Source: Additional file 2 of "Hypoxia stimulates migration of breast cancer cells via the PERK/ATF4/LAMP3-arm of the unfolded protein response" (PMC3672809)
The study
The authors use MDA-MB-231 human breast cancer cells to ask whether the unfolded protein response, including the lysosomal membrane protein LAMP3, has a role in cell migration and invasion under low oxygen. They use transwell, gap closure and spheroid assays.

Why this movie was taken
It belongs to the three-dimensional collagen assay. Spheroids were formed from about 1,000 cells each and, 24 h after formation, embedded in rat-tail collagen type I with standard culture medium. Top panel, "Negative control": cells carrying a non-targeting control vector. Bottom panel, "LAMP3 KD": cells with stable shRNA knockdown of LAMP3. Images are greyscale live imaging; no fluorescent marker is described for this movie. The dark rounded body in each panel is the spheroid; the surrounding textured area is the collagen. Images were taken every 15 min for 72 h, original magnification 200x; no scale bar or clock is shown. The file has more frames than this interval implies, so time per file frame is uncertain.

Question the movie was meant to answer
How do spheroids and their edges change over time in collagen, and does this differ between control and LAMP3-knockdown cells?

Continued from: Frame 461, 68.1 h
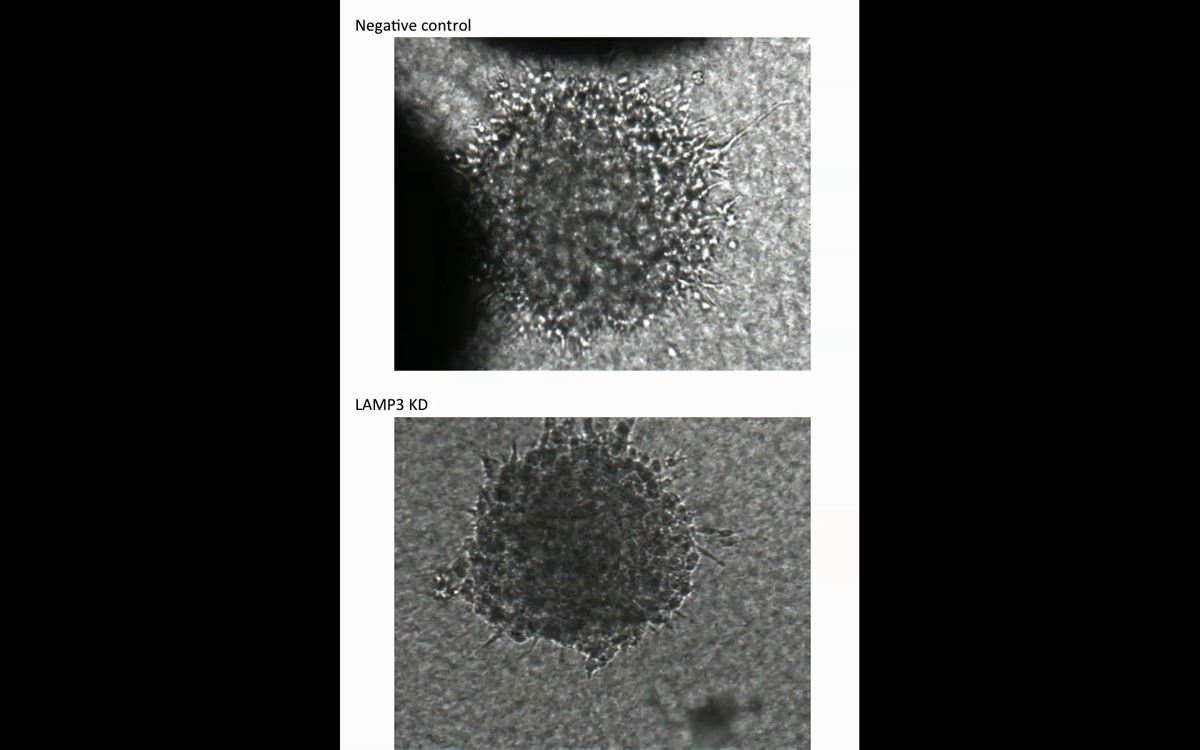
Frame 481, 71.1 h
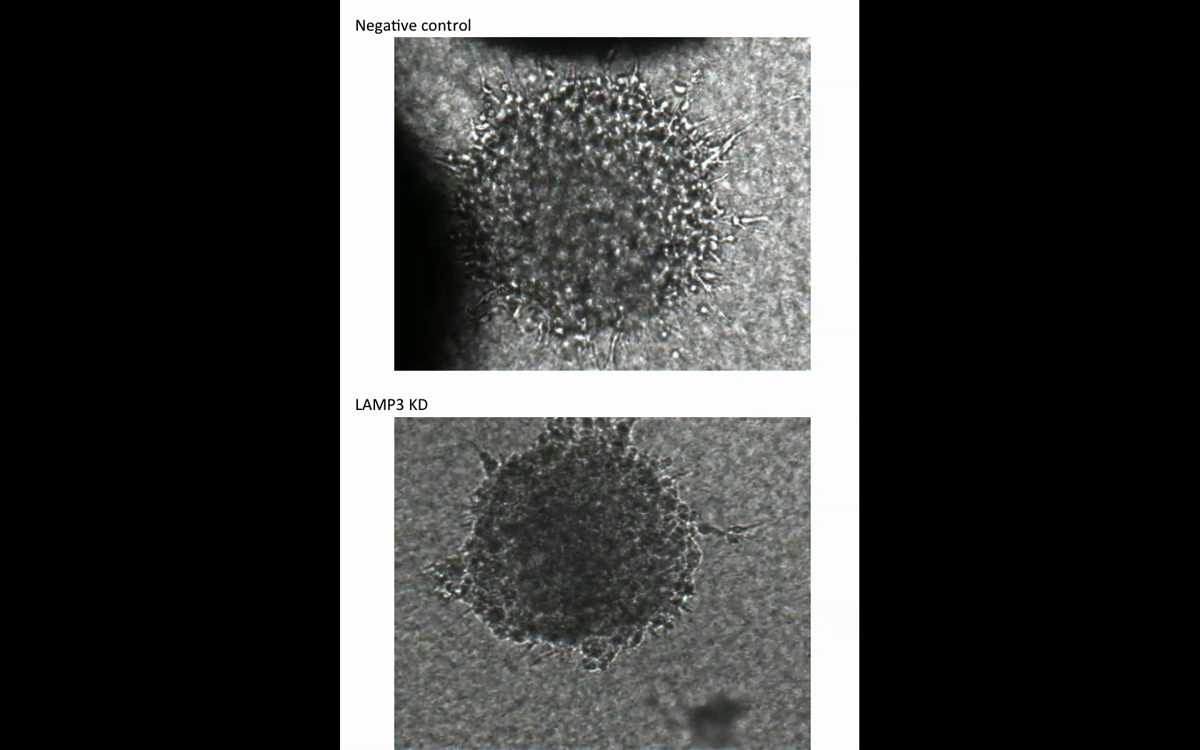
The control is turning its broad front into many radial leaders, while the knockdown concentrates its advance in a few attached processes. From about 69.6 h, control cells at the lower rim send long, slender processes into collagen, and a cell midway along the open flank stretches outward from about 69 h. Spikes also sharpen on the upper rim. Rim cells are probably holding integrin grip while actin-driven extension continues, although crisper cell borders suggest a focus shift that exaggerates fine tips. The long leading strand resolves into a stout base and, far out along the same line, a slender distal body that persists from about 69 h, joined only by a faint thread. A leading cell has probably moved out along the track, drawing its link to the base thin, rather than losing its grip.

In the knockdown, the process beside the side strand shortens to a stub and is gone by about 70.4 h, but the strand itself lengthens into a fine tip. The lower wedge rounds into a lobed cluster, and one upper-flank spike is lost by 70.7 h while another extends a thin process. No cell clearly detaches, which still fits reduced rather than abolished invasion in this single pair.

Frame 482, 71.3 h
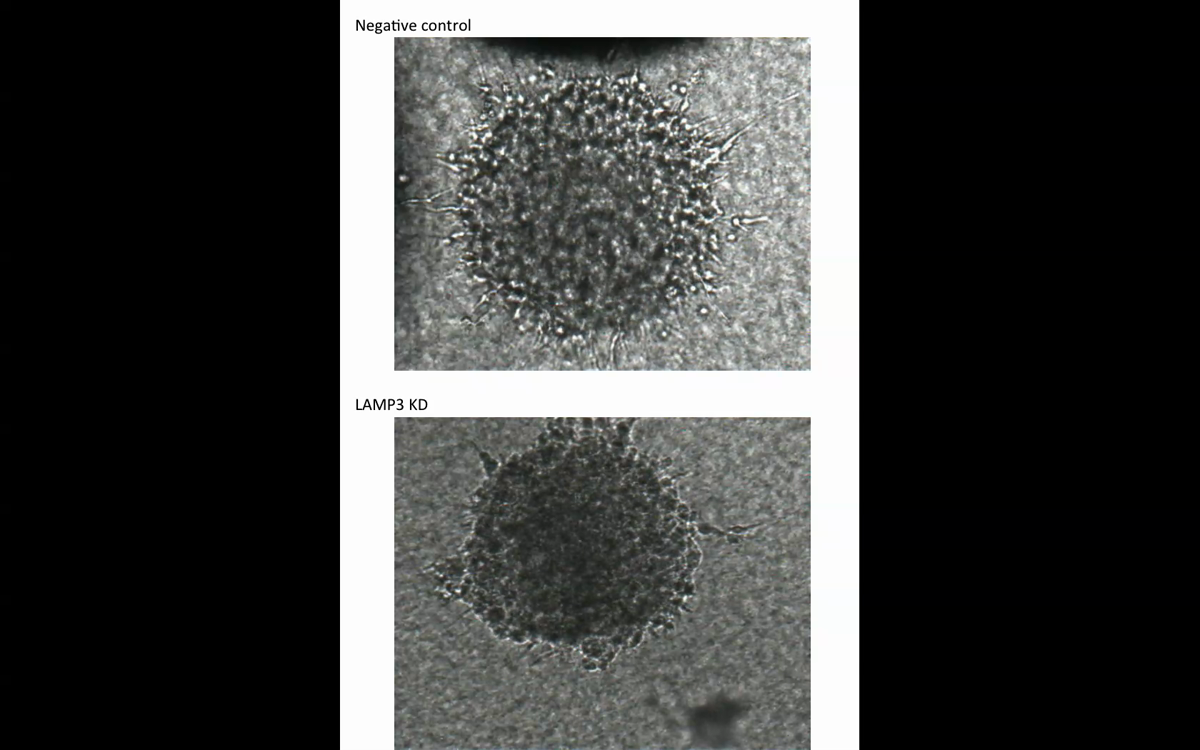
The control has been invading on its hidden flank too: the dark body, which had been drawing back slowly for hours, now leaves that side abruptly and exposes cells already extended into the collagen. Two long, slender processes, one apparently forked, reach well beyond the rim, with shorter radial spikes beside them and angular, elongated cells lower down. A small rounded body farther out may be a detached cell. Processes this long probably grew over hours behind the shadow, as those glimpsed there at 35–39 h suggest, so this is a revealed state rather than a burst of protrusion. The collagen there looks continuous and the rim undented, which supports a bubble or similar obstruction over the light path and weakens the 59.1 h idea that this boundary guided cells.

On the open flank, the leading strand keeps its stout base, thin link and distal body.

The knockdown panel repeats its previous image, so it offers no comparison for this moment. The revealed flank shows that control invasion was underestimated earlier, which widens the contrast in this single pair.

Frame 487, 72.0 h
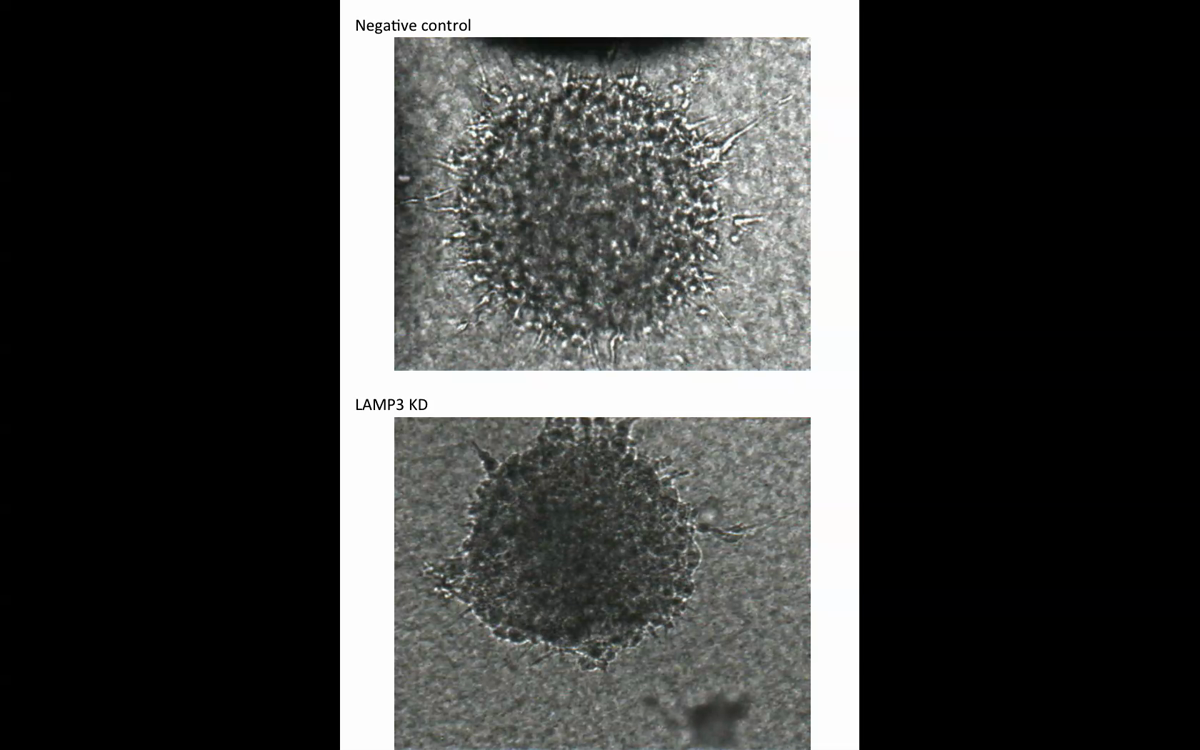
At the end of the movie, the control has cells extended around nearly its whole visible rim, while the knockdown stays more compact and invades through a few attached projections. In the control, spikes on the upper and lower flanks become slimmer and straighter, and the leading strand's distal body stays far out in the collagen, with the base sending a fine process along the line toward it. Midway along the open flank, the stretched cell's link to the rim thins by 71.9 h, so it may be letting go, with a small rounded cell beside it. Rim cells are probably still pulling along integrin-anchored paths. However, the texture inside the mass changes too, so a focus shift probably explains part of this. A second dark obstruction still hides the matrix above the spheroid.

In the knockdown, the lower cluster narrows, fine processes sharpen along the rim, and the upper-flank process looks stouter. The pale, blurred body beside the base of the side strand brightens again; it has been seen at about the same place on and off since about 59 h or before, so it is probably an object out of focus rather than a newly released cell.

LAMP3 loss fits reduced reach and release rather than blocked protrusion, in this single pair; the mechanism remains untested here.

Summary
Loosely cohesive MDA-MB-231 cells invade collagen by extending protrusions, probably gripping fibres through integrins and pulling their bodies outward; matrix cutting may help but is not visible. Both spheroids began compact and stayed in a lag for several hours, mostly rearranging their rims (0.0–1.9 h), although a knockdown side cluster tapered outward by 4.1 h. Control spikes appeared at about 5.5–6.8 h and spread around most of the visible rim; radial cells and a strand followed by 18–21 h. Single control cells lay apart from the rim by about 20–22 h, one moving outward until about 28 h, and a dense fringe covered the open flank by 50.1 h. Withdrawal of a dark obstruction at 71.3 h revealed invasion on the hidden flank too, already glimpsed there at 35–39 h.

Knockdown cells also protruded from about 5.5 h, but at fewer sites, with repeated retraction (about 24–32 and 42–50 h) and regrowth. One cell parted from the rim at about 46.1–47.4 h and then rejoined it. By 72 h that spheroid had enlarged and bore attached projections and lobed outgrowths, without lasting cell release.

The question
Partly. Both spheroids expand and their smooth edges become irregular, but the control changes more: it roughly doubles in width, against about 1.7-fold for the knockdown, and has more widespread radial cells, longer reach and several detached cells. The 22.8, 50.1 and 72.0 h frames show this best, against matched starting sizes at 0.0 h. LAMP3 loss therefore fits reduced and less sustained invasion, not a block to protrusion. One spheroid per condition, unequal contrast, focus shifts, dark bodies over two sides of the control and the knockdown's upper outgrowth reaching the field edge from about 57 h prevent a firm or numerical answer. The two panels often refresh on different file frames, so an unchanged panel over one step is not evidence of still cells. Hypoxia and mechanism are not tested.

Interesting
1. Knockdown protrusions repeatedly extend and collapse, as with the upper projections between 22.8 and 59.1 h, and a cell that left the rim at about 46 h returned within two hours. Adhesion assembly may be impaired: in colorectal cancer cells, LAMP3 with RPL21 promotes immature focal adhesions through FAK/paxillin/ERK signalling (PMC10108486). Control protrusions also retract, so confidence is moderate for the cycling and low for the cause. Protrusion lifetimes with labelled actin and paxillin, plus LAMP3 re-expression, would test it.

2. Knockdown rim cells often remain rounded, bordered lobes and advance as attached groups (50.1–72.0 h), suggesting stronger cohesion or weaker matrix traction. Confidence is low to moderate, because contrast and focus differ. Junction staining, traction measurements and matched confocal imaging could separate these.

3. The knockdown mass enlarges considerably despite little cell release, and its centre darkens relative to the collagen after about 36 h (from 0.53 to 0.43 of collagen brightness), while the control's centre pales (from 0.33 at 4 h to 0.49). Growth within a mass that stays thick, against flattening or loosening as control cells leave, would fit, but light and focus differ between panels. Confidence is high for the enlargement, low for the cause. EdU labelling, three-dimensional nuclear counts and proliferation blockade would distinguish proliferation from spreading, and show whether growth differences contribute to the contrast.

